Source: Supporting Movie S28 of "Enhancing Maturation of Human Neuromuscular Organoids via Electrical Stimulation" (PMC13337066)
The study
The authors grow organoids containing spinal cord neurons and skeletal muscle from human induced pluripotent stem cells, train some with repeated electrical pulses, and compare them with unpaced controls.

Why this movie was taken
It belongs to a set used for mechanical measurements of organoids during electrical stimulation (control, stable training, increasing training). The printed label reads "Day 60 chronic EPS-NMO (increasing)": trained from day 30 to day 60, 30 min every other day, with pulse settings raised every 10 days (0.5–1 Hz, 5–10 V, 2–10 ms). The line is WTC-11 with GFP-tagged titin, but this is brightfield, so no fluorescent marker is shown. The methods refer to the muscle region as the dark region. Single panel; part of a second organoid is at the left edge. Test pulses are 1 Hz, 10 V, 10 ms. The methods give 60 s recordings with pulses starting after the first 10 s; no clock is printed, and pulse times are not marked. Scale bar 1 mm.

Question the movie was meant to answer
Does the outline or area of the organoid change during the recording, and if so when, where and how?

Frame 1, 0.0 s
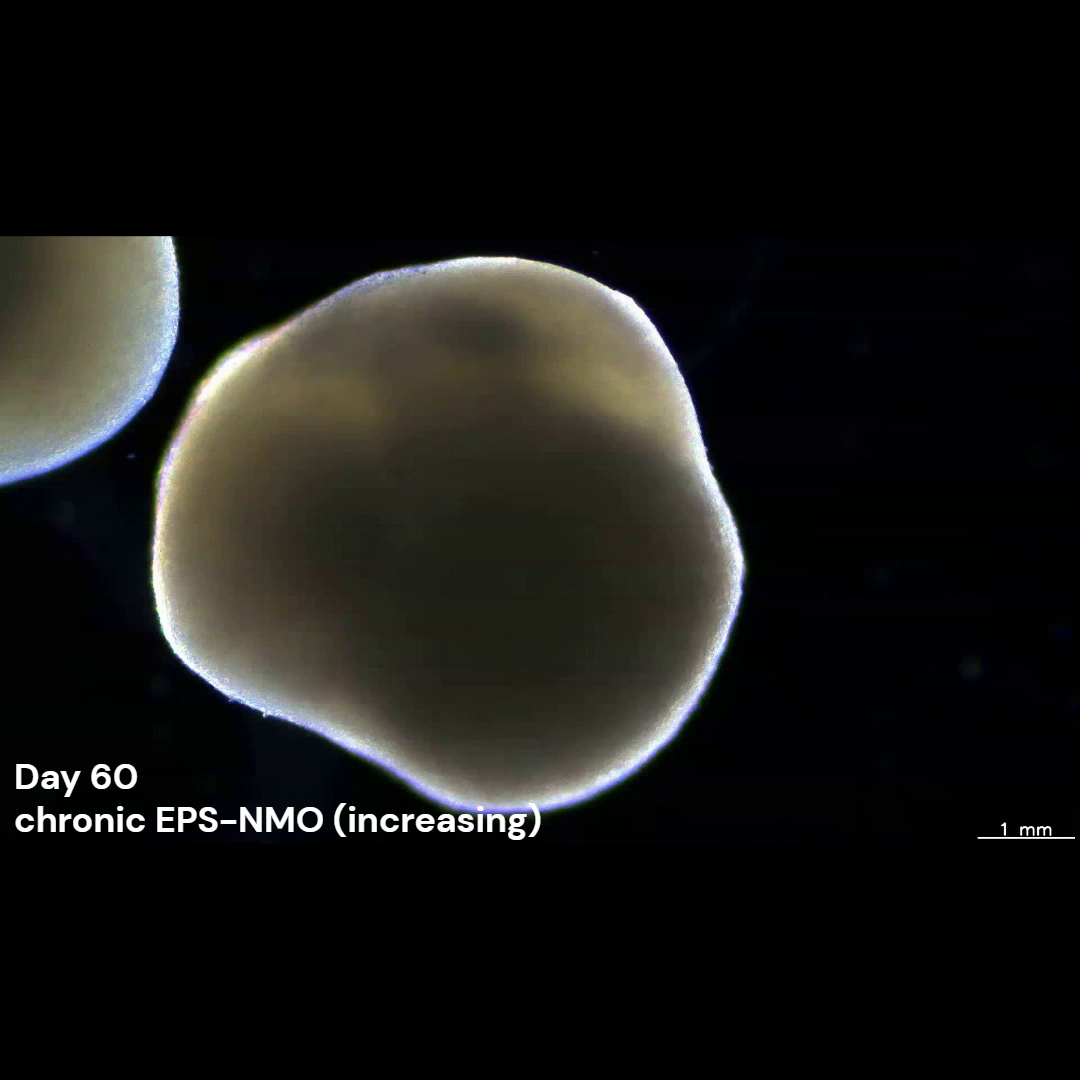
This organoid couples two tissues grown from the same human stem cells: spinal cord neurons and skeletal muscle. Normally, motor neurons release acetylcholine at neuromuscular junctions, the muscle fibres depolarise, calcium leaves the sarcoplasmic reticulum, and actin and myosin shorten the sarcomeres, with titin serving as the elastic spring. A field pulse can enter this chain at either point, firing motor axons or depolarising the fibres directly, so a twitch alone would not show which cells responded first. With no skeleton or tendon to pull on, the fibres can only deform the surrounding tissue, which makes the outline a readout of net force.

The organoid is about 6 mm across and lobed. By the authors' convention, the broad dark mass filling its centre and lower lobe is muscle, although thick tissue also blocks light; the paler upper and left-hand tissue is probably mostly neural. Shallow indentations on the right and lower-left flanks may mark where lobes meet. The rim is smooth and continuous, with no obvious tearing after a month of training. If the recording follows the methods, this is the unstimulated baseline, but one frame cannot tell relaxed muscle from muscle holding tone or contracting spontaneously. The test is whether 1 Hz pulses make this trained muscle pull the outline inward.

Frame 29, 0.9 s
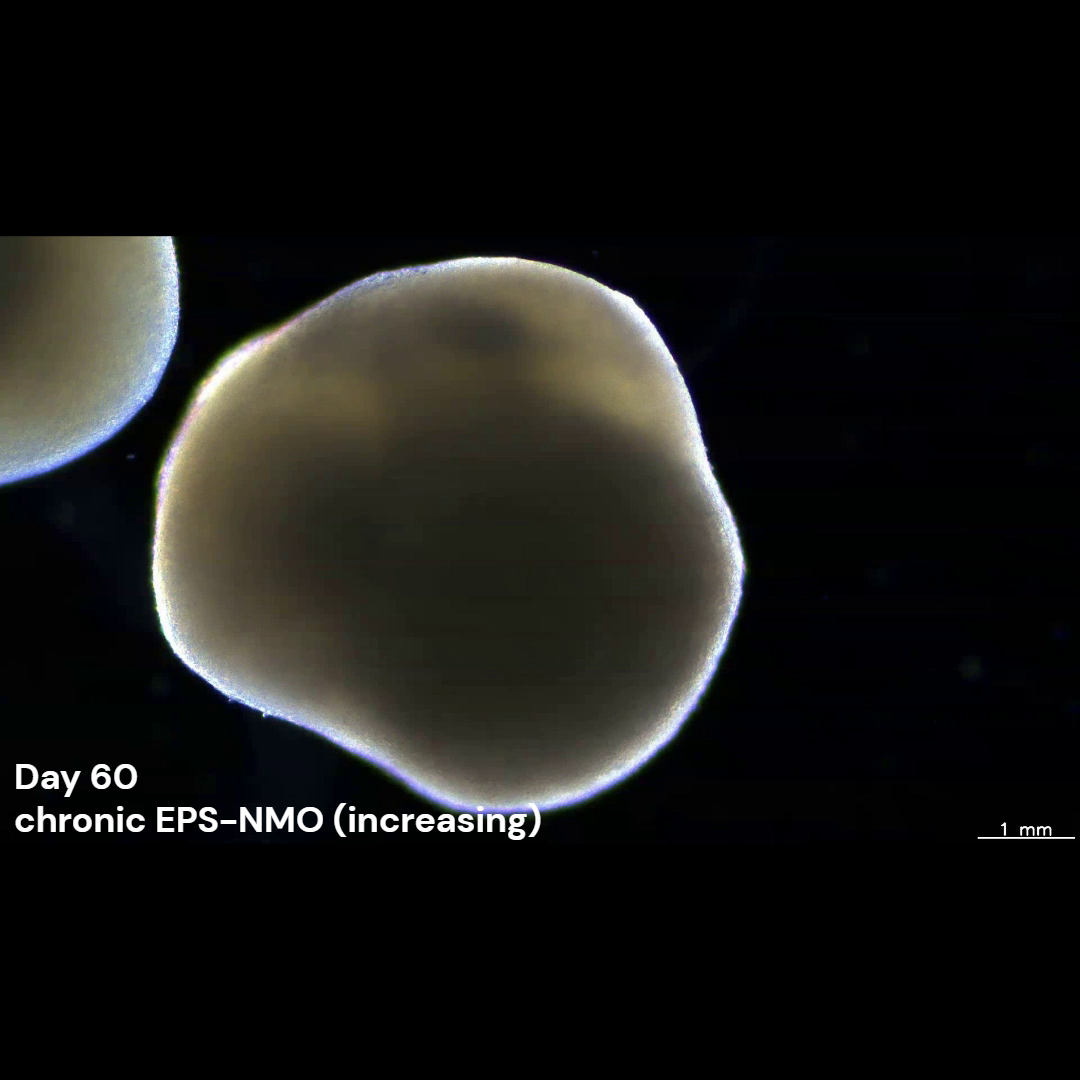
The muscle produces no visible net shortening over this first 0.9 s. The rim of the dark lobe, the indentations on both flanks and the pale upper tissue all hold their positions, and the neighbouring organoid is still too. Twitches in immature skeletal muscle generally last a few hundred milliseconds, so a strong whole-lobe contraction should have shown up at this sampling.

This fits the expected unstimulated baseline: whatever the motor neurons are doing, they are not driving a synchronous contraction large enough to move the surface. It also makes large spontaneous twitching less likely during this short window, but it does not rule out steady tone, which would leave the outline constant, or small, unaligned contractions deep in the opaque tissue that cancel before reaching the rim. The present outline can serve as a provisional reference for any later pull.

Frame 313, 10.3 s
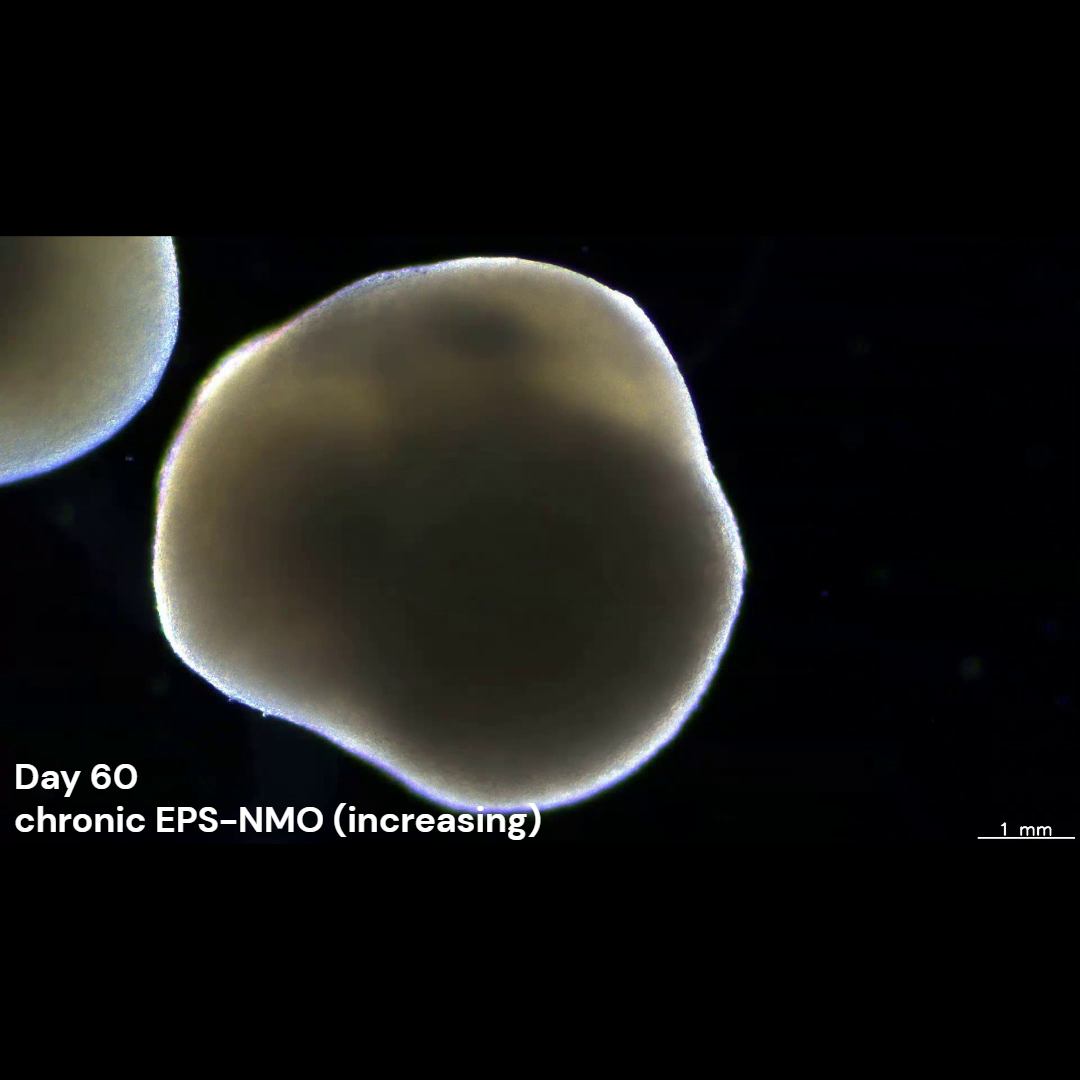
The muscle is still not pulling the surface inward. Every part of the rim stays within about 4 micrometres over any one second between 0.9 and 10.3 s, with no inward pull and recoil, so neither spontaneous twitching nor a brief contraction that relaxed again disturbed this baseline at the surface. The organoid only slides by about 10 micrometres toward its right-hand side, slowing as it goes, and its area stays constant to within a few hundredths of a percent, so it is settling on the dish rather than swelling, sagging or gaining tone.

The methods place the first pulses at about 10 s, so this moment sits at the nominal changeover. Excitation and calcium release take only milliseconds to tens of milliseconds, and immature twitches commonly peak within a few hundred, so a strong response to a pulse at exactly 10 s might already be visible. Since pulse times are unmarked, the stillness more safely extends the baseline than shows that the muscle failed to respond.

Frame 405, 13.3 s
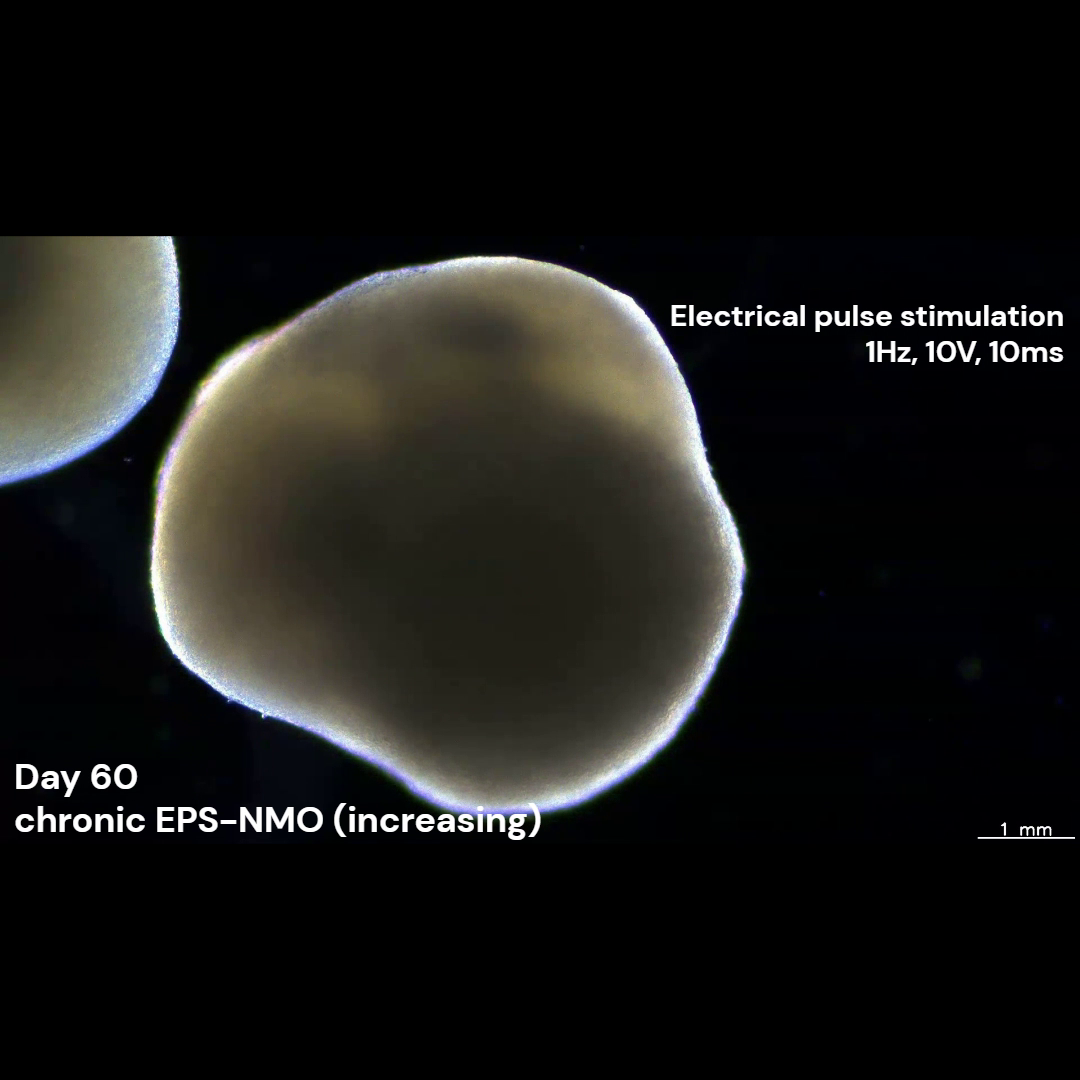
The muscle now answers the pulses with clear twitches. The caption appears at 10.4 s, and between 10.5 and 10.65 s the indentation above the right-hand prominence, where pale tissue meets the dark lobe, is suddenly drawn in by nearly 70 micrometres; the upper-left shoulder is pulled in by about 40. The lower-right and lower-left rims bulge out by about 40, as expected when tissue of nearly constant volume is squeezed in one place. Two more twitches follow at 11.6 and 12.5 s, about one per second, and at 13.3 s the third is mostly relaxed.

Nearly all the pull comes within about 0.13 to 0.26 s, fitting calcium release and cross-bridge shortening in many fibres at once; relaxation takes most of the rest of each second. The right-hand indentation never returns to baseline between pulses, and the left flank stays about 20 micrometres farther out. Part of this is a slide and slight roll of the unanchored organoid, so incomplete relaxation cannot be measured from it. The neighbouring organoid moves only about 2 micrometres, which rules out a shaken camera. Field pulses could have fired motor axons, fibres or both.

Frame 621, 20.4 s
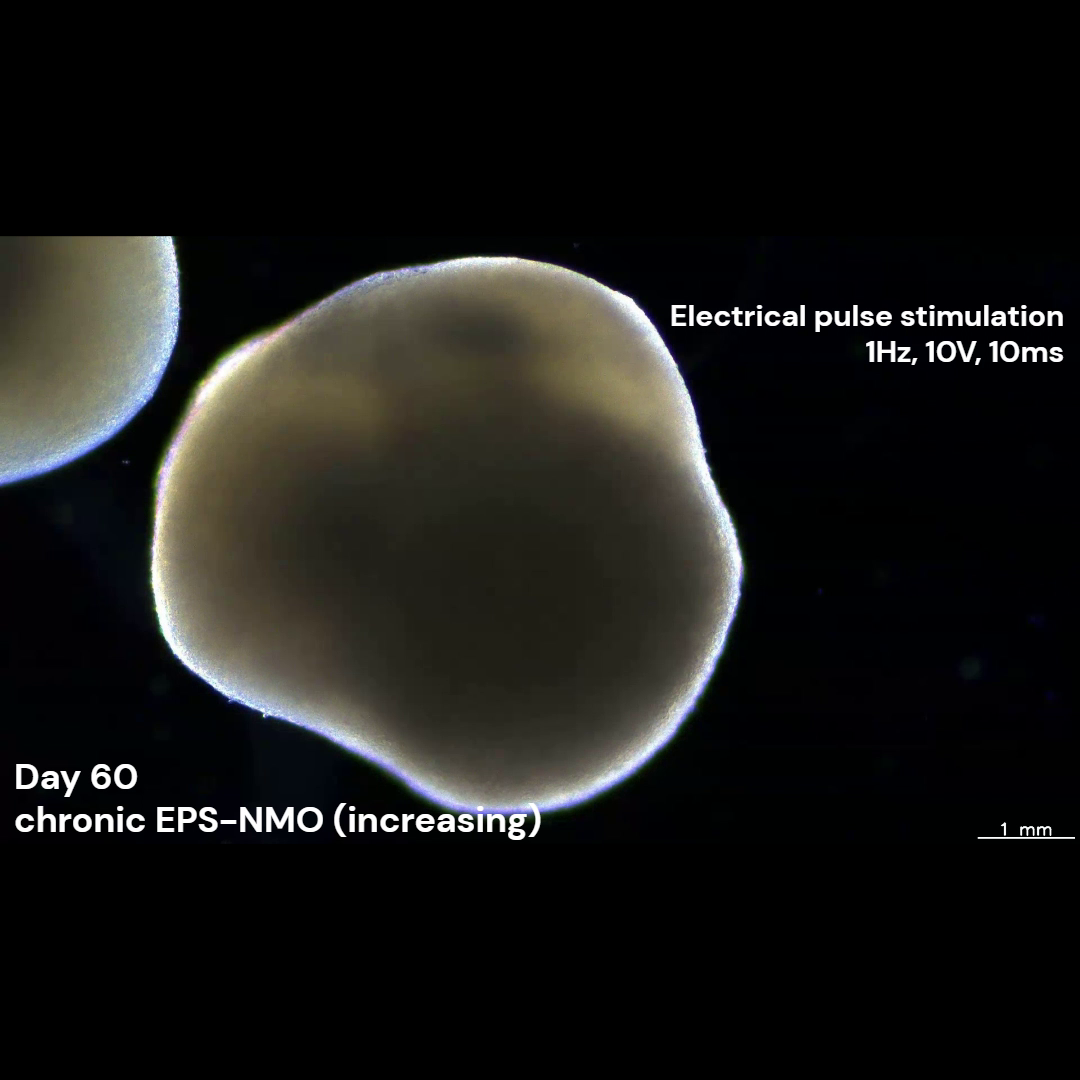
The muscle keeps twitching in step with the pacing. Ten complete twitches have followed one another at intervals of about 1 s since 10.5 s, none skipped, and 20.4 s falls at the end of a relaxation, just as the next begins. Each pulse draws the indentation above the right-hand prominence in by about 37 micrometres and pushes the lower-right rim out by about 32. The first twitch moved the indentation nearly 70, largely because it started from the undisturbed resting shape; the inward peak is now no shallower than it was then.

Force does not pile up from beat to beat: the position between pulses steadies with the indentation about 40 micrometres inside its baseline. Calcium is evidently cleared well enough for separate twitches. In human stem-cell-derived engineered muscle, 1 Hz also gives single twitches, and force fuses to its maximum only near 20 Hz (PMC10656354). The lasting inset could be residual tone, but the whole organoid has also slid about 15 micrometres toward its left side and turned by about 0.3 degrees since the first pulse, so much of it is probably resettling.

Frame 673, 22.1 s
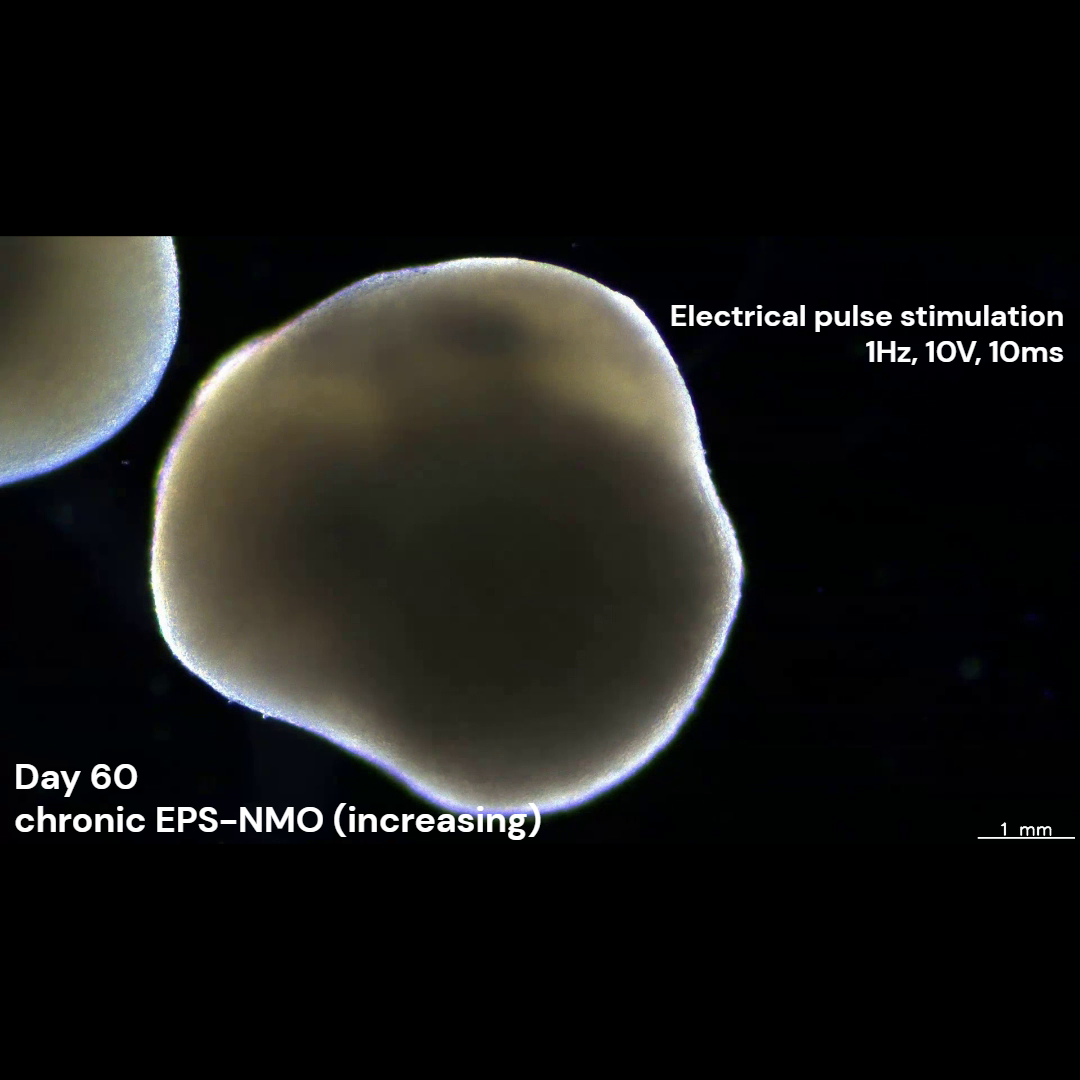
The muscle has just twitched for the twelfth time and is relaxing at 22.1 s. Between 21.4 and 21.7 s the indentation above the right-hand prominence is drawn in by about 35 micrometres while the lower-right rim moves out by almost 30; by 22.1 s roughly half of that has been recovered. The prominence looks sharper because the tissue above it is pulled in, while its own tip and the flank just below hardly move.

The inward pull lies at the boundary of the pale tissue and the dark lobe and recurs across the organoid at the upper-left shoulder, as if a belt tightened there and pushed tissue toward the lower pole. Fibres running along or near this boundary could do that, though their direction cannot be seen. Part of each beat is also a small shift of the whole organoid toward that pole, but shifting and turning alone do not account for the pattern, so the tissue itself deforms. Because volume is displaced rather than lost, projected area barely changes.

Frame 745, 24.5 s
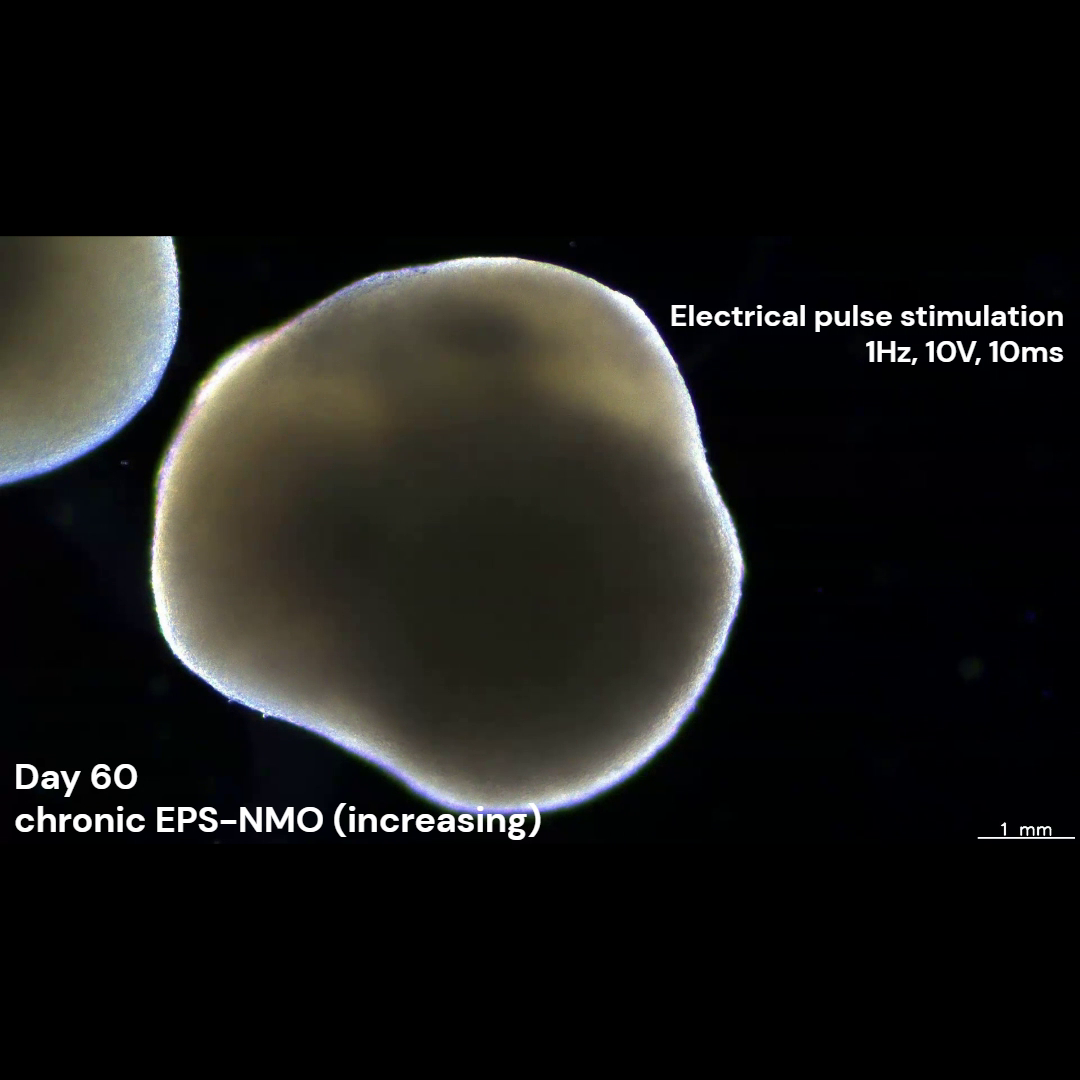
The muscle completes two further twitches, at 22.5 and 23.4 s, and by 24.5 s has relaxed to its between-pulse shape. Each time the indentation above the right-hand prominence is drawn in by about 33 micrometres within a quarter of a second, then eases back over the next 0.6 to 0.7 s, with the lower-right rim moving out and back in step. The upper-left shoulder also moves in by just under 20 micrometres, so this is an organoid-wide response and not a twitch confined to one flank.

A quick pull with slower recovery suits skeletal muscle: calcium release starts cross-bridge cycling within tens of milliseconds, whereas calcium reuptake, cross-bridge detachment and elastic recoil of titin and the surrounding tissue take longer. The close repeat of site, size and timing from beat to beat fits fibres captured by the pacing, and no equivalent movement occurred before the caption. The outline alone cannot show whether nerve or muscle fired first.

